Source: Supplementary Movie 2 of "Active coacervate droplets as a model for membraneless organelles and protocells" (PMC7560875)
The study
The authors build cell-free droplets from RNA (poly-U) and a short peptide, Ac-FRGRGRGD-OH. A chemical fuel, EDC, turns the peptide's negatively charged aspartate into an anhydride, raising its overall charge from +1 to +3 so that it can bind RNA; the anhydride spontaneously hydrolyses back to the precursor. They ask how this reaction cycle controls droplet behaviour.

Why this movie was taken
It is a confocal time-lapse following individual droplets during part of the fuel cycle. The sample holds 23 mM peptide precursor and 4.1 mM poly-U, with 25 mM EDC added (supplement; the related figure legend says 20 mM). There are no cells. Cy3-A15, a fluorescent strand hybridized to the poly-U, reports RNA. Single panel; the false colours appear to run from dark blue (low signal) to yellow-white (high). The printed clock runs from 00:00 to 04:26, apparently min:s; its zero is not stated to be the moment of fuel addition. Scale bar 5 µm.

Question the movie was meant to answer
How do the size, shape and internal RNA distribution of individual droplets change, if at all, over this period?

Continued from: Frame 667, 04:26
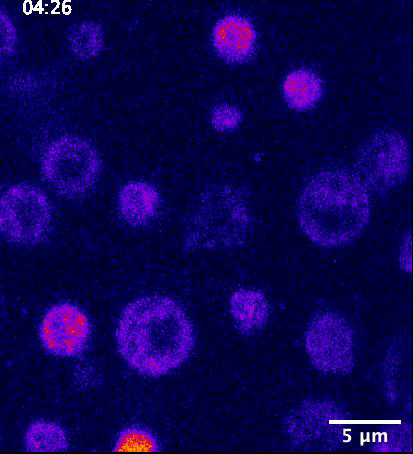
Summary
EDC converts the weakly binding peptide into a +3 anhydride that bridges poly-U into droplets, while hydrolysis reverses this. The study's full-cycle movie shows this field from about 12.6 min on its clock, long after early fusion, so this is the declining part of the cycle. At 00:00 most droplets were filled with RNA, but two were already hollow. RNA-poor pockets then opened at different times: the cluster's spotted droplet had one core by 01:24, the lower-centre droplet opened from 02:27, its smaller filled neighbours from 03:17, and the large right-hand one was clearly demixed by 03:28. Hollowing droplets widened. Some then broke up: a left-edge droplet from about 02:06, an originally hollow one at 02:27–02:40, one at the top edge near 03:20, and by 04:26 the former spotted droplet, which thus shows nearly the whole course. Vacuolation as bridging weakens fits this, but anhydride was not measured.

Residents also dimmed steadily: a filled droplet that stayed about 3.2 µm wide lost roughly two-thirds of its signal between 00:46 and 02:40. Bleaching probably contributes, so dimming alone does not show RNA loss.

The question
The movie answers most of this. Internal distribution clearly changes: poly-U goes from filling most droplets (00:00) to patches and two-sided arrangements (00:30–02:09), then rims around RNA-poor cores (04:26). Sizes do not fall steadily. The large right-hand droplet widens from 4.0 to 5.0 µm, the lower-centre one from 4.2 to 5.2 µm, the lower-right one from 4.0 to 4.8 µm between 00:40 and 01:45, and the spotted one from about 3.6 to 4.5 µm by 01:45 before narrowing to about 4.0 µm. Most stay round until they fragment; the formerly two-sided droplet instead turns oval after about 03:00 and does not grow. Fragments fade within seconds, so some droplets are lost, but most survive to the end. Single optical sections leave rotation and some of the growth uncertain, and the cause cannot be tied to fuel level here.

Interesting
1. Droplets swell as they hollow, then tear. The droplet beside the central one held 3.1–3.3 µm while filled and widened to 3.8 µm as its core opened. In a related system, poly-U shells swell and fragment as hydrolysis adds negative charge, and vacuoles have been linked to osmotic pressure (PMC9828839). Confidence in the swelling is good, in its cause moderate. Z-stacks with an inert tracer would measure volume and uptake, and unscanned control fields would separate RNA loss from bleaching.

2. Droplets touch repeatedly, one cluster for over 12 seconds, without visible fusion, although the full-cycle movie labels fusion near 3 min. Resistance may therefore be acquired late, by surface charge or slow RNA relaxation; the lasting oval shape of one droplet hints at stiffening, and poly-U droplets with a related peptide are thought to hold solid, long-lived RNA speckles (PMC13485242). No fusion was seen; the reason is a guess. Optical tweezers could hold pairs together at different stages, with FRAP measuring mobility.

3. Neighbours sharing one solution hollow and break up minutes apart, and size does not set the order: a ring only 2.5 µm wide appears by 01:45 while larger droplets stay filled. Others report that droplets must exceed a threshold size to form vacuoles (PMC13485242), so small rings may be fragments or older droplets that were once larger. The asynchrony is clear, the cause a guess. Tracking labelled peptide and RNA in each droplet from fuel addition could show which predicts hollowing.

